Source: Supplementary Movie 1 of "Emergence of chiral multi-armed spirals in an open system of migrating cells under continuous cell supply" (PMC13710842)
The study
The authors film a mutant strain of the social amoeba Dictyostelium discoideum, called KI (KI-5), which lacks chemotaxis and does not aggregate when starved. They ask how a population of migrating cells organises itself when new cells keep entering from one place, and compare the experiments with computer models.

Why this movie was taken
It is the basic whole-field recording of the assay. About 20 µl of a paste-like suspension of starved KI cells was loaded into a dimple of 2 mm radius on non-nutrient 1.5% agar; this pellet serves as the cell source. The paper describes the cell source region as dark; the large black disc at the centre matches its position and size. Single panel, no fluorescent marker: 4× phase contrast, 11 × 14 tiles stitched (tile edges may show), dish upside down on an inverted microscope. Images were processed so that regions of high cell density look brighter. One frame every 10 min; the printed clock, read as h:min, runs from 00:00 to 59:50. Whether 00:00 is the moment of loading is not stated. Scale bar 5 mm.

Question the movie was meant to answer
How are the cells distributed around the source over time, and does their arrangement or movement show any large-scale organisation?

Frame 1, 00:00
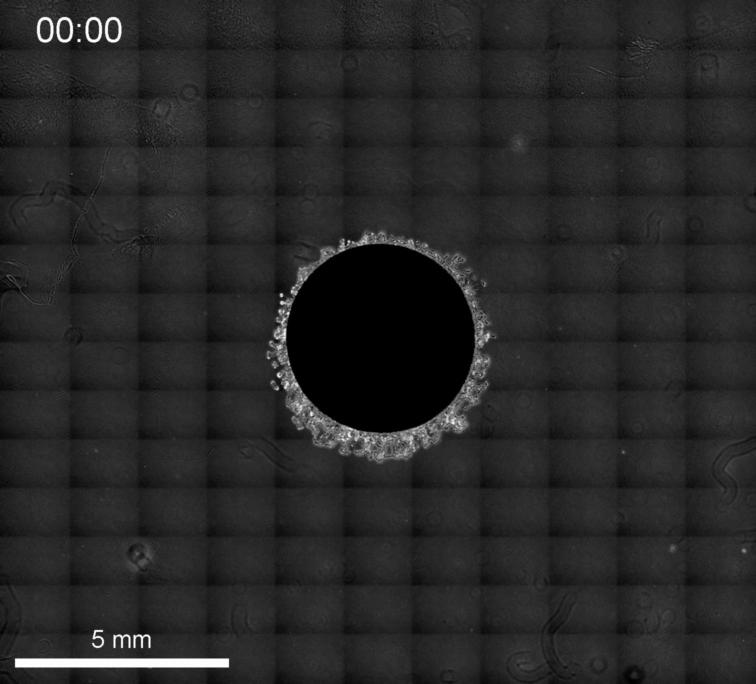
Starved Dictyostelium amoebae are packed in a central dimple, a reservoir from which cells can crawl onto bare, non-nutrient agar. Each cell, roughly 10 µm long, moves by actin-driven protrusion at its front and myosin-assisted retraction at its rear. Starved wild-type cells relay cAMP pulses and stream up the gradients into aggregates. KI cells lack chemotaxis and do not aggregate, so any order that appears must come largely from other sources: self-propulsion, crowding, adhesion and contact between neighbours. In other work, KI cells follow one another by contact and, spread as a layer, form travelling bands. Here the assay asks what such cells do when newcomers keep entering from one place.

At this point the population has barely left its source. Cells form a dense, ragged collar around the dark pellet region, about 0.2 mm wide on its thinnest side and 0.6 mm on its widest. Its edge is broken into small lobes and a few detached clumps, so the front is not smooth; some of this unevenness probably reflects how the paste spilled during loading. The agar beyond shows no recognisable cell population; its worm-like tracks and rings look like surface marks. No large-scale pattern is visible yet, and one frame cannot show movement.

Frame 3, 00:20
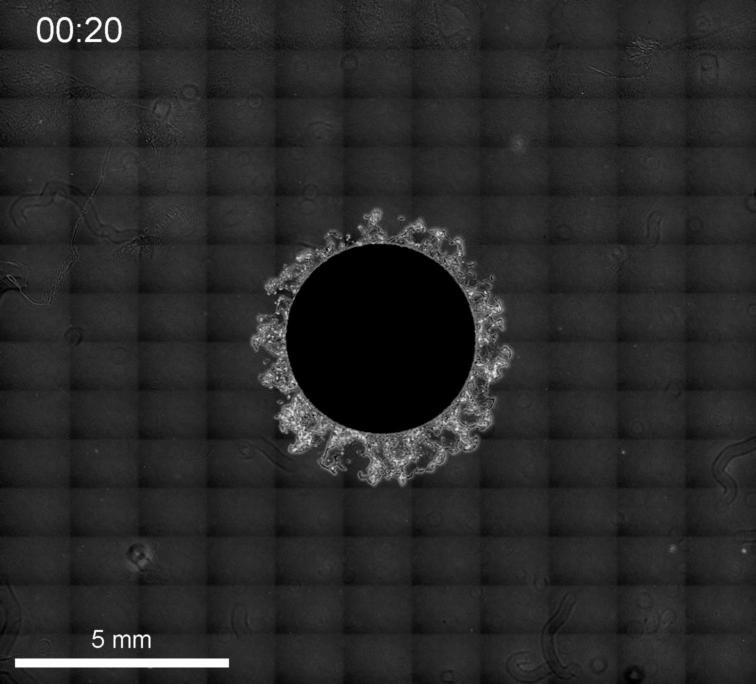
The cells are moving outward all around the source as cohesive groups. The farthest lobes have gained about 0.4-0.6 mm in 20 min, or 20-30 µm/min, at a broadly similar pace in both 10-min steps. In other work KI cells crawl at about 18 µm/min outside travelling bands and 23 µm/min inside them, and the bands advance at about 30 µm/min (PMC7213982), so active crawling could supply most of this advance. Crowded cells pressing out of the dimple, or wet paste still spreading, may add to it.

The advance is also becoming less even. The small lobes of the collar have lengthened into fingers and curled arcs, and nearly bare pockets have opened between and behind them, most clearly on the side where the collar was thickest. Cells are therefore leaving some ground as they move on, instead of filling it as a uniform sheet. Cell-cell adhesion and contact following could hold each lobe together, but individual cells are not resolved here. The lobes mostly point outward, with no shared direction around the source yet.

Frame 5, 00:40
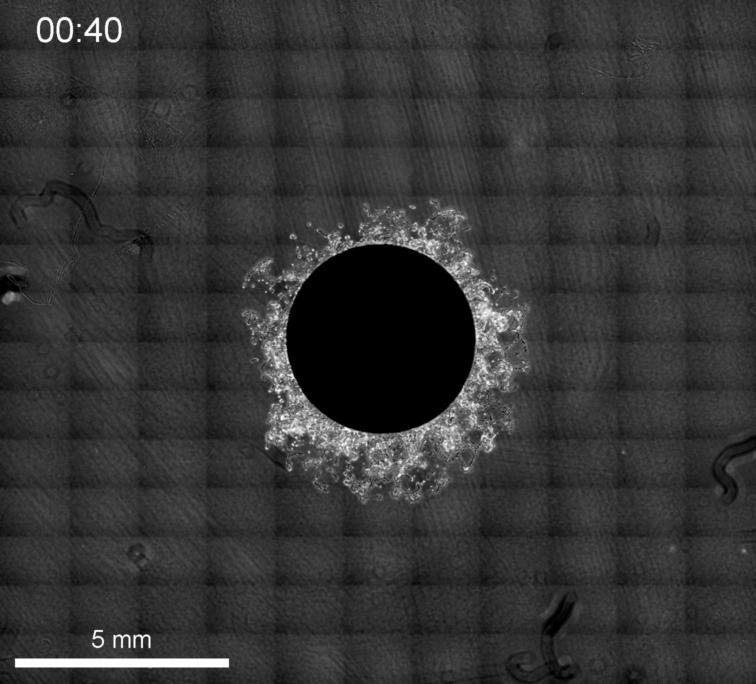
Cells keep entering the agar, and the population now grades from a dense inner zone to a looser margin. Next to the source, many of the bare pockets between lobes have filled into a nearly continuous rough band. Newcomers from the dimple have probably occupied this ground, perhaps joined by cells turning back or spreading sideways, so the openings noted earlier were largely temporary. Overall brightness also rises, so I rely on the filling of gaps rather than on brightness.

At the margin, the compact fingers loosen into small clumps, open loops and arcs, with one crescent standing almost apart from the collar. Cells seem to spread apart where space is free, while adhesion or contact following may keep small groups together. The farthest edges gain about 0.2-0.45 mm, or 10-22 µm/min, within the range of KI crawling. A common direction is now beginning: besides moving outward, clumps and lobes shift clockwise around the source, in nearly every sector and at about 15 µm/min by the second 10-min step. Bare agar farther out does not shift, so this is the cells and not the dish. The cells are probably starting to align with their neighbours.

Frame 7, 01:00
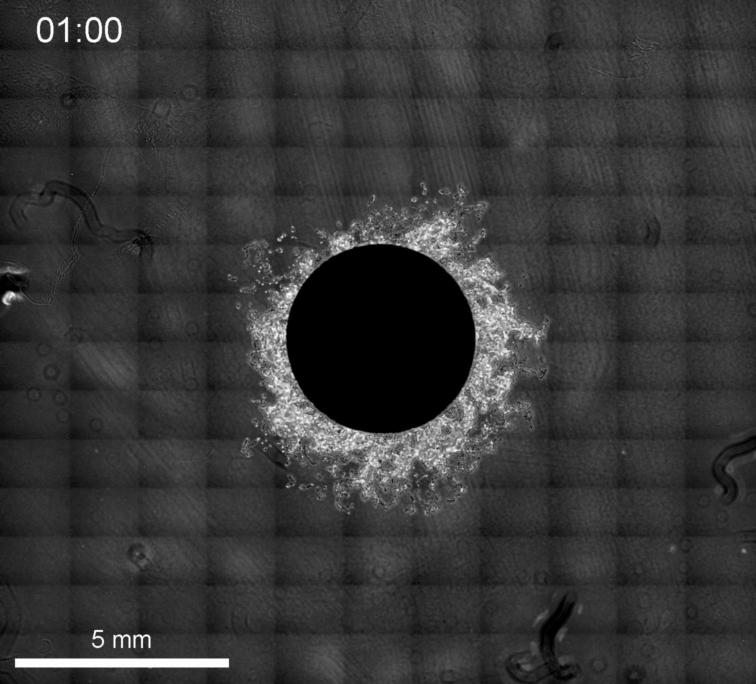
The source keeps feeding cells outward, and the inner population is merging into a broader, more continuous zone, roughly 0.5-1 mm wide over most of the circumference but still thin on the side where the crescent stood. The loops and pockets that marked individual lobes are largely replaced by a fine, locally streaky texture. Neighbouring groups have probably met and mixed as newcomers arrived, and the streaks may be short files of aligned cells, although single cells are not resolved.

The margin behaves differently. The nearly separate crescent breaks up into scattered small clumps, and one compact outward spur loosens into thin branches. Attachments within these outer groups are therefore temporary, so strong adhesion seems less likely to hold them together than I suggested earlier. The farthest edges gain about 0.2-0.45 mm, the same 10-22 µm/min as in the previous interval. This steady pace fits active crawling, though some crowding pressure could remain. The clockwise drift strengthens: in most sectors lobes and clumps move sideways at about 10-20 µm/min, roughly as fast as they move outward. Cells leaving the source are therefore gaining one sense of rotation early, while the margin still looks disordered.

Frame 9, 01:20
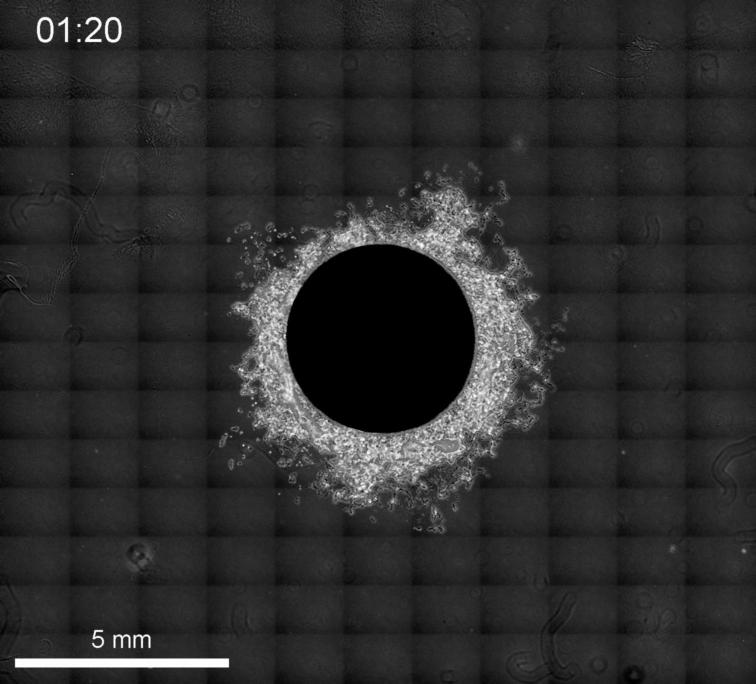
Newcomers are filling the ground around the source, turning the inner population into an almost continuous, dense sheet, roughly 1-1.5 mm wide over much of the circumference. The side thinned when the crescent broke up is still narrower, but more evenly covered. The fine streaks noted earlier now give way to a granular texture; sharper imaging contributes, so I would not read this as lost alignment. A smooth oval patch and a tangential streak near the source may be tightly packed cells or trapped fluid.

The farthest edges gain about 0.2-0.5 mm, or 10-25 µm/min, so expansion has not slowed. The outward spur has shed small clumps, again suggesting weak attachments. The scattered clumps beside the thin side gain little ground, while the neighbouring dense front nearly draws level with them; 20 min is too short to tell whether sparse cells wander or are simply delayed. The margin keeps its clockwise drift, at about 17-19 µm/min in nearly every sector. A shared sideways motion this close to KI crawling speed suggests that cells in the new sheet move around the source together, probably aligned by contact between neighbours.

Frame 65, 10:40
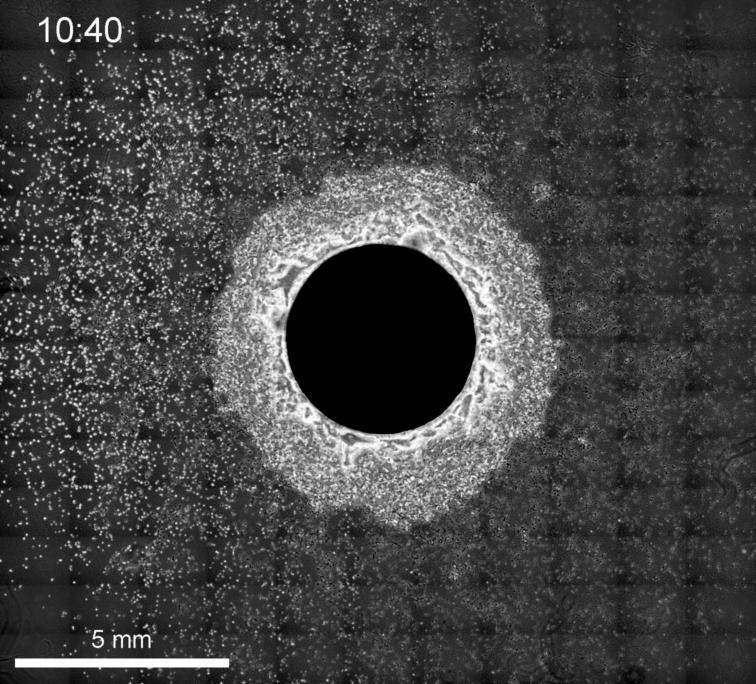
The population has separated into two states: a dense sheet that turns around the source, and a dilute scatter of cells and clumps reaching the edges of the field. From about 3 to 9 h the sheet's edge stalls near 1.6 mm outside the rim. Crowding, adhesion or contact following probably retains cells while supply balances escape; by 10:40 the edge has crept to about 1.8 mm. Scattered cells meanwhile reach the upper edge in 4-5 h and the left edge, 6.8 mm from the rim, in about 6 h. That is near 19 µm/min, about KI crawling speed (18-23 µm/min, PMC7213982), so they must travel quite straight.

The sheet is ordered, although it forms no bands. Lobes and texture at its margin drift clockwise, as displayed, at about 25-30 µm/min, probably the outer part of a layer of aligned, circling cells. Against the rim, cells pile into mounds that become a coarse network of ridges and gaps, and these creep the opposite way: counterclockwise at about 10 µm/min from 2.5 to 6.5 h, slowing to 3-4 µm/min. Whether the piled cells themselves move counterclockwise, or only the ridges do, is not resolved.

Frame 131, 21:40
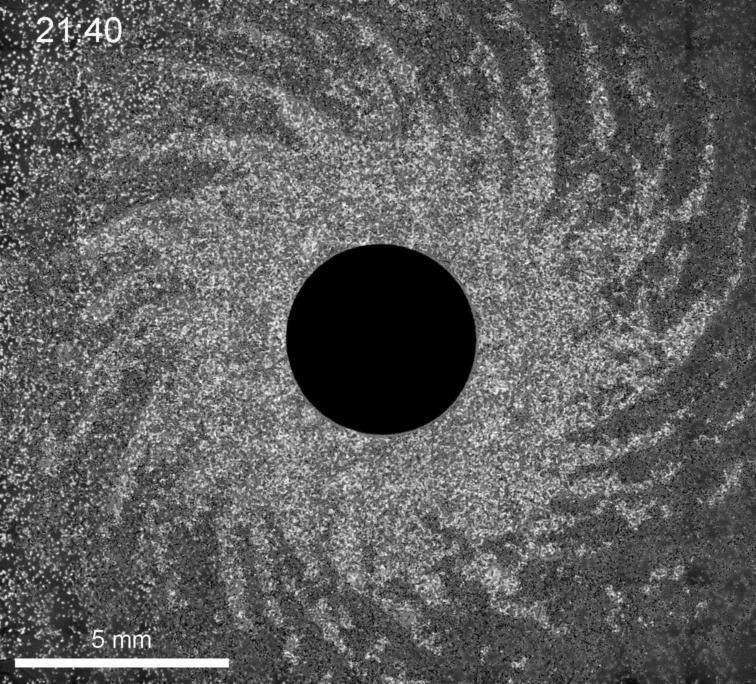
The population is now organised on a large scale: the dense sheet breaks up at its margin into curved bands, separated by sparser lanes, that wind around the source as a many-armed spiral. Before this the sheet nearly doubled in width, from 1.8 mm at 10:40 to about 3 mm beyond the rim by 17 h, so the earlier supply-escape balance was temporary. From about 16 h its edge frayed into short slanted strips that lengthened into the bands. Traced outward, these bend counterclockwise all around the source as displayed.

Cells lacking chemotaxis are unlikely to do this by following cAMP spirals. The sense was set earlier: the margin already drifted clockwise, and the bands keep that rotation with their outer ends trailing. Contact following could align neighbours into travelling bands, as in other KI layers (PMC7213982), and cells leaving a rotating sheet would carry its direction outward. One dish cannot separate a built-in turning bias from chance.

The bands travel broadside, outward and clockwise, at about 20 µm/min. Nearer the source, the ridges have given way to an even, granular sheet. Single-cell motion is not resolved.

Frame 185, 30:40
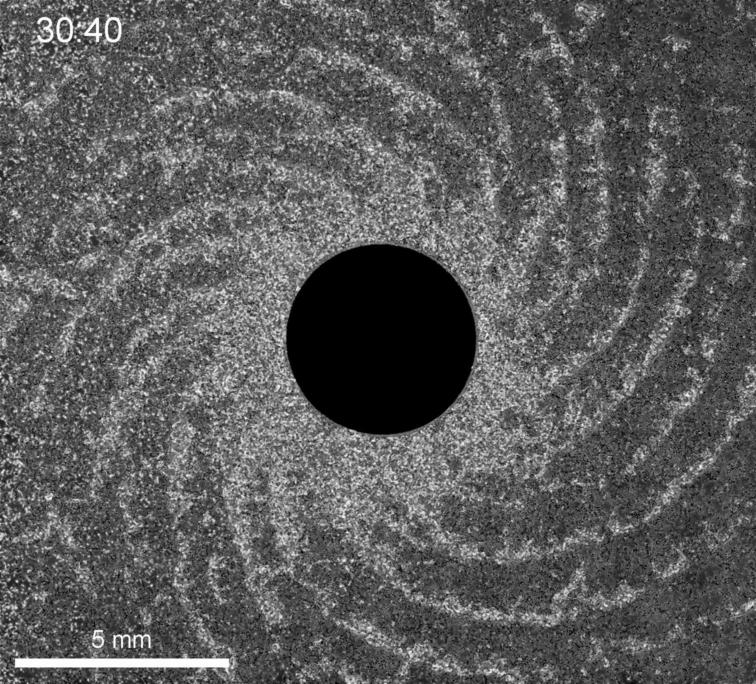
The spiral has become a sustained travelling pattern rather than a one-time break-up of the sheet. Narrower, more continuous bands now wind across most of the field with the same handedness, while the dense sheet has shrunk to roughly 1-2 mm around much of the source. The population therefore seems to be moving into the bands, and fresh strips separate at the sheet's margin as older ones move away.

On the clearest side, neighbouring bands lie about 1.3 mm apart and advance broadside at a steady 20-22 µm/min, so one passes a fixed point roughly every hour. Because the bands are tilted, this outward travel turns the spiral clockwise as displayed. Contact following probably keeps neighbouring cells aligned across each band while newcomers renew its inner end. Cells may also join at the front and drop off behind, since the lanes are not empty and single cells are not resolved. Outer bands break and bridge without destroying the spiral, which suggests that local alignment is continually rebuilt.

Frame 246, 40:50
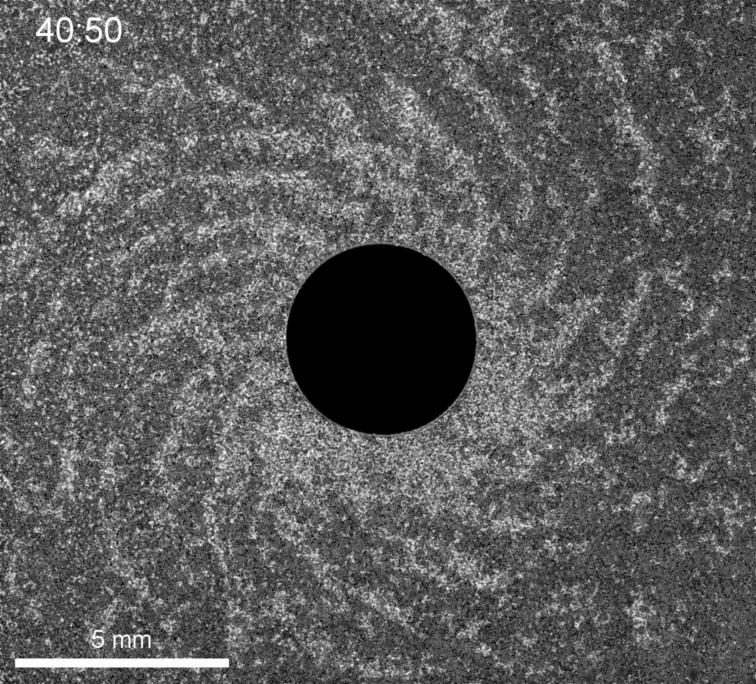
The population has kept its spiral and its handedness, but the bands are now less coherent. At about 20 µm/min a band should leave the field in roughly 5-7 h, so those present at 30:40 have probably been replaced. New bands inherit the same sense, either from the existing spiral or from a turning bias renewed in newcomers; this dish cannot tell which.

The long arcs below and to the right of the source have broken into short segments and clumps, and lanes contrast less with bands. Yet one segment followed for 80 min still advances broadside at about 20 µm/min. Band speed therefore survives while lateral continuity is lost, which suggests weaker linking along the bands rather than slower crawling. Fewer newcomers or ageing starved cells could explain this.

On the upper side, bands now begin almost at the source rim, about 1 mm apart on the upper left, whereas a patchy dense sheet persists below. Supply or retention is thus probably uneven around the rim.

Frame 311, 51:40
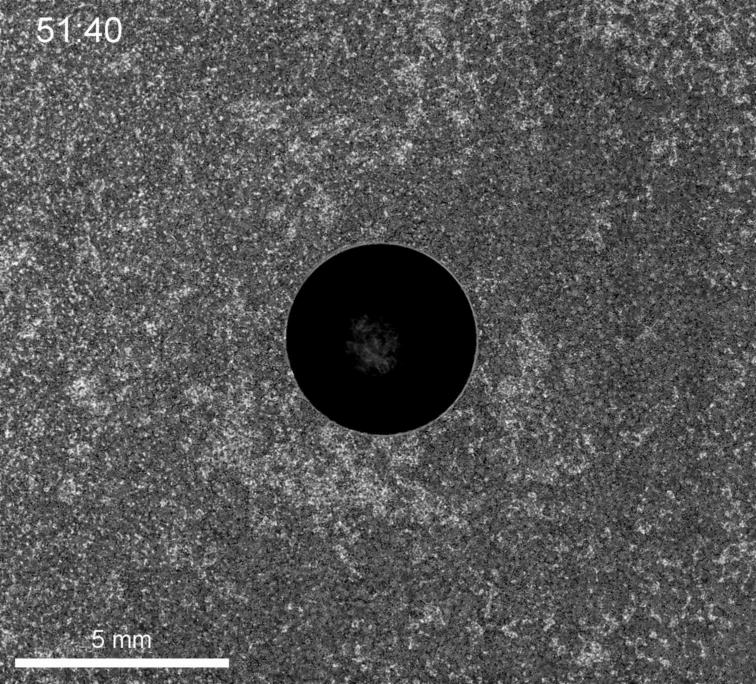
The population has largely lost its spiral: cells still cover the field, but the dense bands and sparse lanes have blurred into an uneven scatter. Arms remain readable, mainly above the source, until about 47-48 h. Since then short arcs and clumps change shape or fade within 10-20 min, so cells no longer hold neighbours in long, lasting fronts. The handedness has weakened rather than vanished: surviving arcs still drift clockwise at roughly 20 µm/min. More of the fine texture also stays in place from one frame to the next than at 30:40, so some cells have probably slowed or stopped. The dense sheet is reduced to a patchy crescent below the source and a weak patch beside it.

Inside the source, formerly uniformly dark, a pale patch appears at about 47 h and is now about 1.2 mm wide. The pellet has probably thinned enough there to transmit light, which favours the falling supply I suggested at 40:50. With fewer newcomers, bands would not be renewed at their inner ends, and cells dropping off would fill the lanes. The spiral thus seems to need continued inflow, although ageing cells losing motility or contact following, or wanderers returning from beyond the field, could also erase it.

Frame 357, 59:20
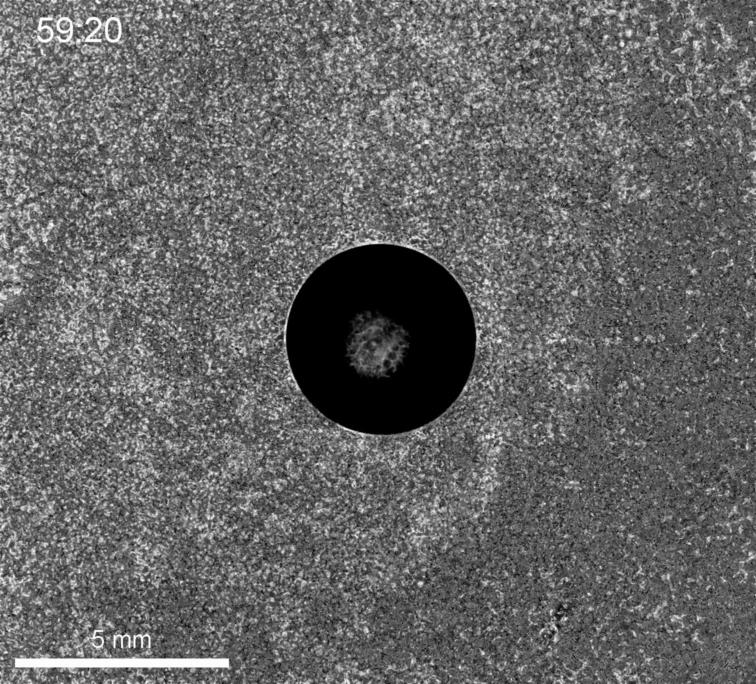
The population stays mostly disordered, but one remnant of the travelling order persists. No spiral returns, yet a dense patch about 6 mm from the source centre, on its upper side, swings clockwise through roughly 45° between 51:40 and 56:00. That is near 19 µm/min, the old band speed and sense, before the patch spreads out and fades. Local groups can therefore still travel together after the spiral has gone, while a growing share of the surrounding texture hardly moves. By 59:00 the last dense crescent has shrunk to a patch below and to the left of the source, which changes shape near the rim for about an hour rather than launching outward as a new band.

In the source, the pale area has widened from about 1.2 to 1.5 mm and shows a mesh of strands around dark gaps. The mesh changes within 10 min, so cells there may be alive and motile, although focus could contribute. The pellet is thinning but not simply empty; ageing or weakened contact following may matter as much as falling supply.

At 59:10 much of the field brightens within one frame while the source patch dims. Similar brightenings of 20-40 min have recurred every hour or two throughout, so this is optical, not a new wave.

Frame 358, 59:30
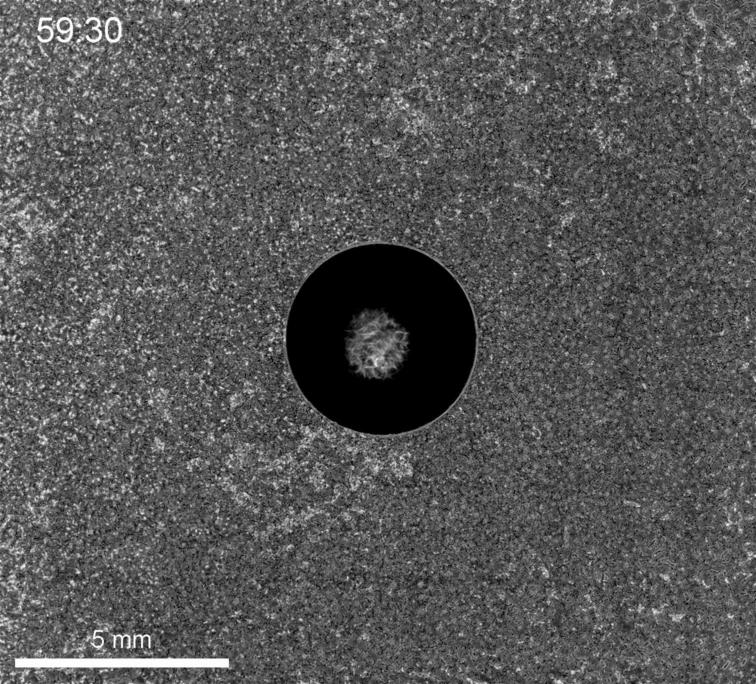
The population stays disordered: cells still cover the field and no band or shared handedness has returned. The brightening that began at 59:10 has now reversed across most of the field within 10 min. Cells crawling at about 20 µm/min could move only 0.2 mm in that time, so they cannot have emptied such a large area. This supports the optical reading and argues against a late pulse of newcomers. With the glare gone, small clumps again stand out below and to the left of the source, where the last dense patch lay at 59:00, so those cells were probably there throughout, merely masked.

In the source, the pale area stays about 1.5 mm wide, but its mesh with rounded gaps now appears as fine, interwoven strands. Cells may be rearranging, but a focus shift to another depth of the pellet could look the same, so this step is weaker evidence for motility there than I suggested at 59:20.

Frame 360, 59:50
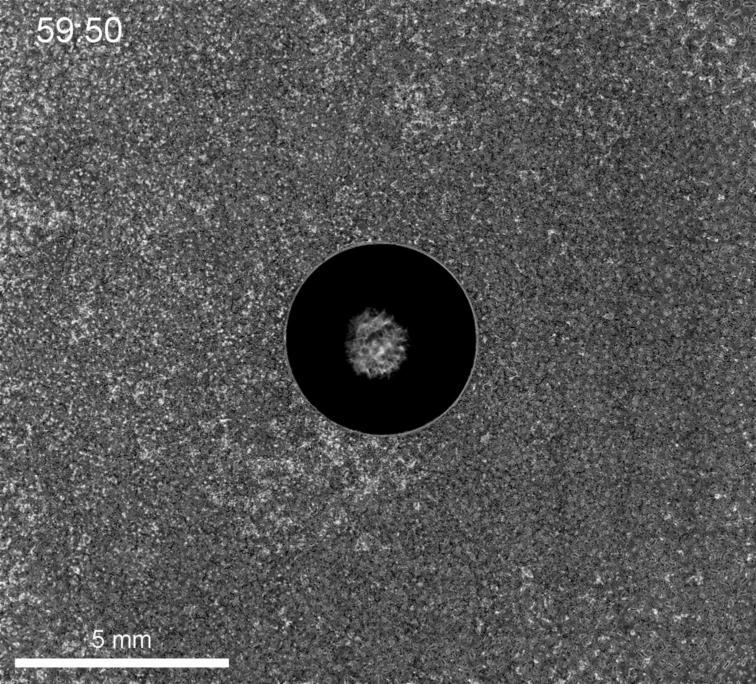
The population ends in its disordered state: over these 20 min no band, sparse lane or shared handedness returns. Much of the texture now stays nearly in place, as it increasingly has over the preceding hours, so many cells have probably slowed, stuck or died. Some still seem to move and group locally. On the left of the source, a small clump narrows into a short file and then loosens. If it is the same group throughout, it travels about 0.4-0.6 mm outward, near the earlier band speed of 20 µm/min, but one faint clump is weak evidence that crawling and contact following persist. Below the source, the dense patch keeps its place, but an oblique string of clumps at its outer edge fades.

In the pellet, the pale area stays about 1.5 mm wide while its rounded mesh reappears and then blurs again, so I still cannot separate cell rearrangement from focus.

Over the whole recording, spiral order was strong while a dense sheet fed the bands and weakened as that sheet shrank. This fits a need for inflow, but ageing and declining motility changed over the same hours and remain alternatives.

